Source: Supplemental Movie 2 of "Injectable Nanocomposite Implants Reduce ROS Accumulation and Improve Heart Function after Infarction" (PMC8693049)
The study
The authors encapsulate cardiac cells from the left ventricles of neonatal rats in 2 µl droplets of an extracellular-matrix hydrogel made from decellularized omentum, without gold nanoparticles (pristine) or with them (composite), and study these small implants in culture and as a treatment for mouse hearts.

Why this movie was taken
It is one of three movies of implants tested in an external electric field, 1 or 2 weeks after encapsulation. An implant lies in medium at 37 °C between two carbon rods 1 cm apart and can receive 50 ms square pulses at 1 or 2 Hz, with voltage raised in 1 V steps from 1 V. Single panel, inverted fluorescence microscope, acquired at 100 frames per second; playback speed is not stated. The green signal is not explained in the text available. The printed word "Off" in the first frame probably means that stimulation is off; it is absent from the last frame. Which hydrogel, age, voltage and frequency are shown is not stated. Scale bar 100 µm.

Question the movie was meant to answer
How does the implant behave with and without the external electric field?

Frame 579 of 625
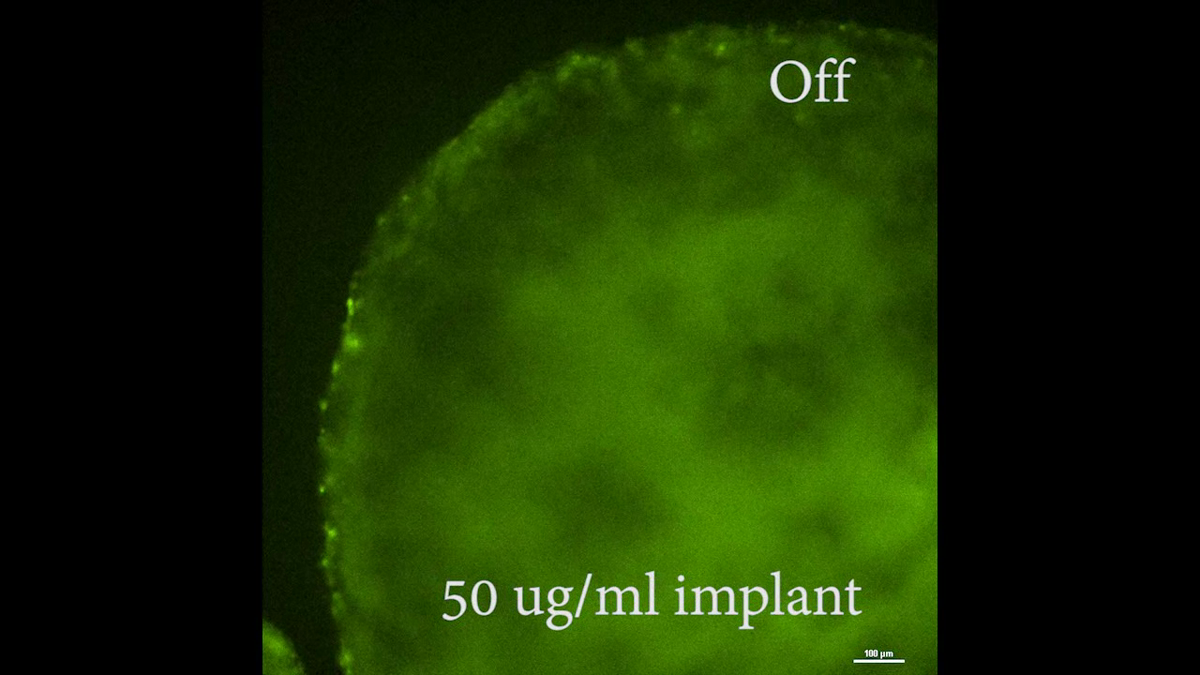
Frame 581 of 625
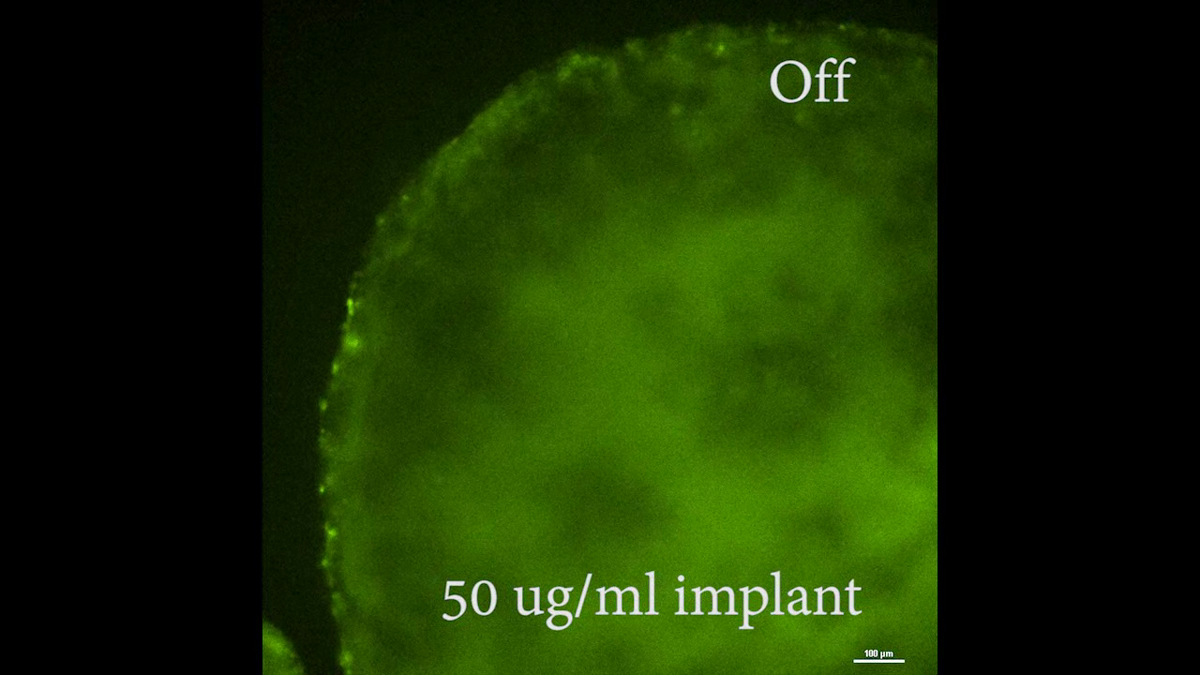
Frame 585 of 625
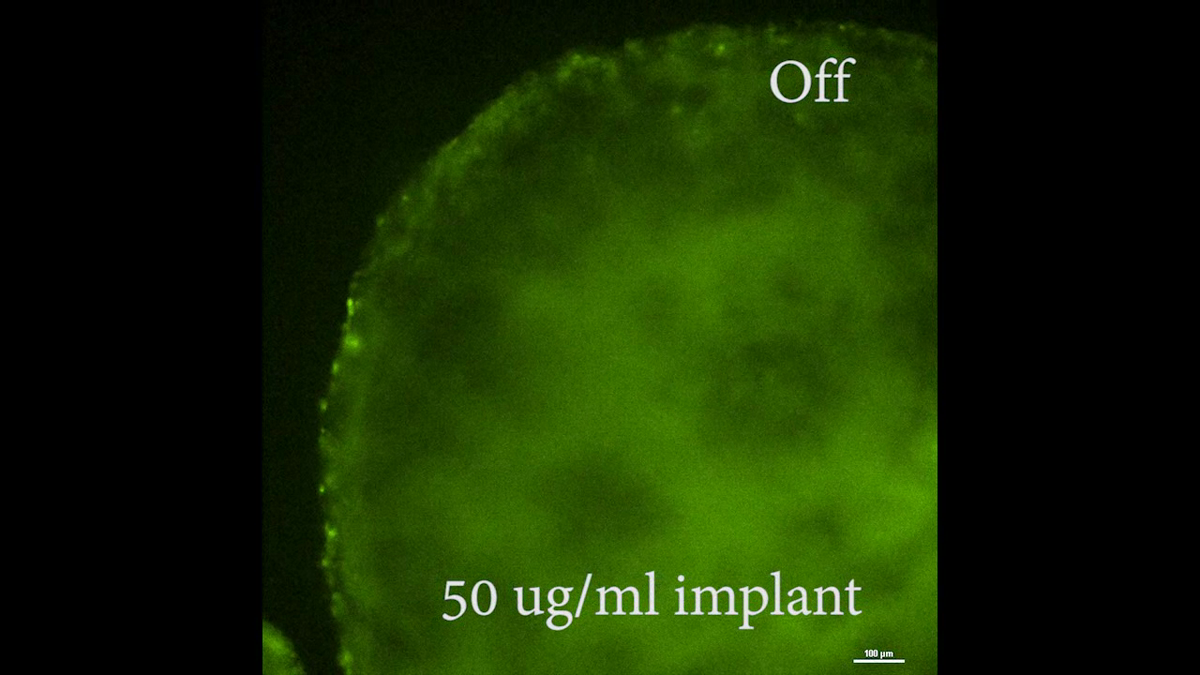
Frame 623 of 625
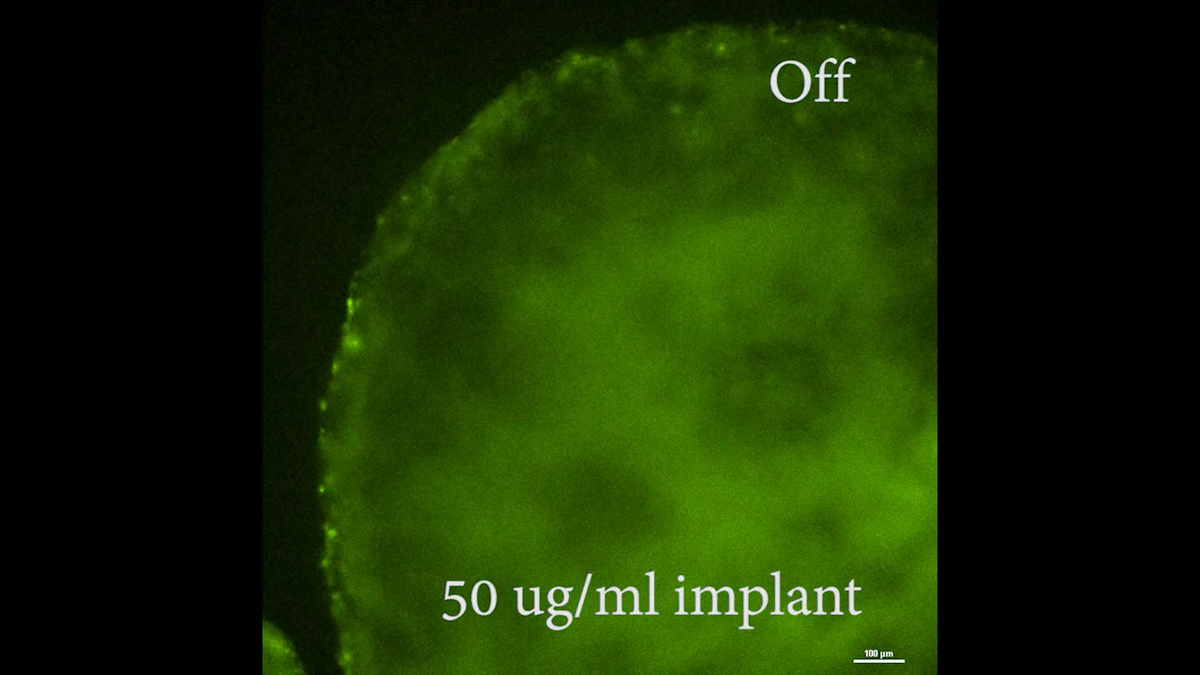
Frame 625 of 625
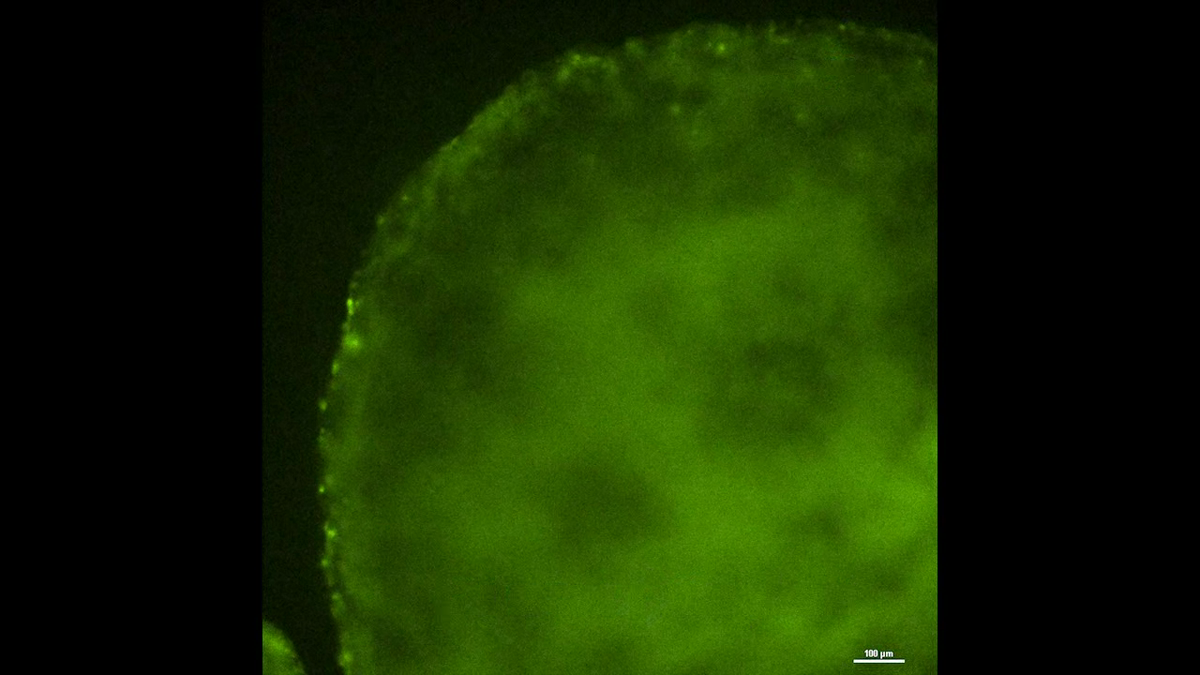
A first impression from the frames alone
Local spontaneous twitch about 3 s after 2 Hz pacing, with a deep spot that brightens and stays bright. Seen: about 3 s after the last paced beat, part of the left rim moved inward by a little over half a micrometre and relaxed in about 0.5 s (frames 555-567). The upper-left rim moved slightly and the neighbouring piece did not, while a deep spot brightened by several percent and stayed bright. Known: calcium loading during faster pacing can cause spontaneous store release, and sodium-calcium exchange can turn this into local depolarization. Inference: a poorly coupled group fired without recruiting the implant, and one cell or cluster may have become calcium-loaded. The left rim is also a late-activating region, so weak coupling there would fit both facts. It is a single event, and the link between spot and twitch is only coincidence in time.

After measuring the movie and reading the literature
Weak spontaneous twitch three seconds after pacing stops
About three seconds after 2 Hz pacing stops, the left side of this one heart-cell implant makes a single faint unpaced movement; a deep spot brightens around the same time, but other spots brighten slowly on their own before and after pacing, so a link between the two is not shown.

What cannot be tested comes first: one implant was filmed per condition, Off windows last about 5 s, no drug, dead-cell dye or named calcium indicator is available. Mechanism is therefore untested.

Seen: the twitch is real. The rim shifts inward by 0.23 px, about half a micrometre, at frame 561; 91 other Off time points never exceed 0.052. It lasts about half a second, begins 74 frames (3.0 s) after the last paced upstroke, and is one event in three Off windows. The neighbour does not shift in x, and a later brightness change leaves the tracker flat. A second, cruder edge tracker was too noisy to confirm it. The reader's location needs correcting: movement runs along most of the left and upper-left rim and is strongest at the upper left.

Seen: the deep spot gains 4% and is still about 3% up when the film ends. It continues to rise after the twitch has relaxed. Other interior places in this implant also brighten slowly in Off periods: 6 rises at 5 sites, 3 of the 6 before any pacing. That makes coincidence the best reading. Against it, this spot has one clear event only, and the two sibling movies have no such spots.

Did any cells light up with the twitch? All six strongly paced sites stayed within their Off range. One place near the upper-left rim, (420,270), exceeded its range, but after movement had begun, so moving tissue could explain it. An oscillator at (390,425) rose at 557, but 5 of its 6 Off transients brought no twitch.

Siblings: the 0.5 µg/ml implant makes one large unpaced contraction in 2 of 2 post-pacing windows, the pristine implant in 0 of 2, and this implant in 1 of 2. Before pacing the count is 0 of 3. In the sibling the delay is 80 frames after both 1 and 2 Hz. Triggered beats should come sooner after faster pacing, so this leans against the reader's account; silence before pacing leans against a fixed pacemaker. Neither is decisive.

The paper plots spontaneous contraction rate and excitation threshold but not this event or these spots in the text and supplement read. Nearest opened work is PMC6062622, where partly recruited unpaced contractions occur in drug-treated rat trabeculae. What is left as new is small: a drug-free example in two implants. The proposed chain from spot to twitch to calcium loading is not supported.

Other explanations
A. Calcium loading, store release and triggered depolarization (the reader's account), about 20%. For: 3 of 6 post-pacing and 0 of 3 pre-pacing windows. Against: sibling delay is equal after 1 and 2 Hz (80 and 80 frames), whereas overdrive excitation shortens with faster pacing (PMC4332283), though with one implant and one train of each this is weak. Test needed: ryanodine-receptor or exchanger block; cannot be run.
B. Deep spot triggered the twitch, under 5%. For: both begin near 557. Against: strongest movement is hundreds of pixels away, and the spot keeps rising afterwards.
C. Oscillator at (390,425) triggered it, about 8%. For: rise at 557, with the movement, and strongest correlation in the field. Against: 5 of 6 of its Off transients brought no rim bump above the 0.052 null.
D. Active cells at (420,270), near the upper-left rim: its rise at 559-565 (3.0%) exceeds its Off null maximum (1.85%), which goes against "no light at the source". But it rises at 561-563, after movement began at 557, so movement of bright tissue through the region is as likely. Undecided. (564,246) also rises but within its null (2.4% against 3.0%).
E. Drift, focus, lamp or compression: under 5% for the twitch; focus for the spot not directly tested, about 10%.
F. Dying or lastingly loaded cell at the spot: about 10%; the record is too short and there is no dead-cell dye.

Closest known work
NEAREST: PMC6062622, opened. Paced rat trabeculae show spontaneous contractions and calcium waves between beats, at first not in every cell, later synchronised. Same: unpaced, partly recruited contraction in rat cardiac tissue. Differs: needs isoproterenol plus caffeine, controls showed none; between beats, not 3 s after a train. Left as new: only that such an event appears drug-free in 2 implants of this material.
PMC4160570, opened: rat engineered heart tissue beats spontaneously; aftercontractions under 4-aminopyridine abolished by ryanodine-receptor or exchanger block. Differs: drug-induced and within relaxation.
PMC4332283, opened: recovery beats after pacing in guinea pig heart, automatic against triggered. Differs: whole heart, ECG.
PMC3338611, opened: Fluo-4-loaded neonatal rat myocytes oscillate; uncoupled single cells each at their own rhythm. Same: a candidate for the slow spots. Differs: unpaced cell cultures.
PMC7771078, abstract opening only: single-cell injury signals, a lead for rival F.

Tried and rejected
Fixed-threshold edge tracker: noise 0.15-0.4 px, false movement with brightness change; does not confirm the twitch. Correlation search for the fluorescent source: mostly speckle. Early spot searches failed or printed nothing; replaced by checks. The spot search found 10 rises and 2 falls here but none in the siblings, over a smaller area in each (194,675 px here, 82,875 and 128,325 there), so "such spots are common" was narrowed to this implant. It gave one fall in the 0.5 µg/ml movie. In that movie's first rim block the x-axis test found no event, although its y trace shows both. A y bump in the top block before pacing (frames 75-90) was left out: that block is noisy, and the rim mean shows nothing there.

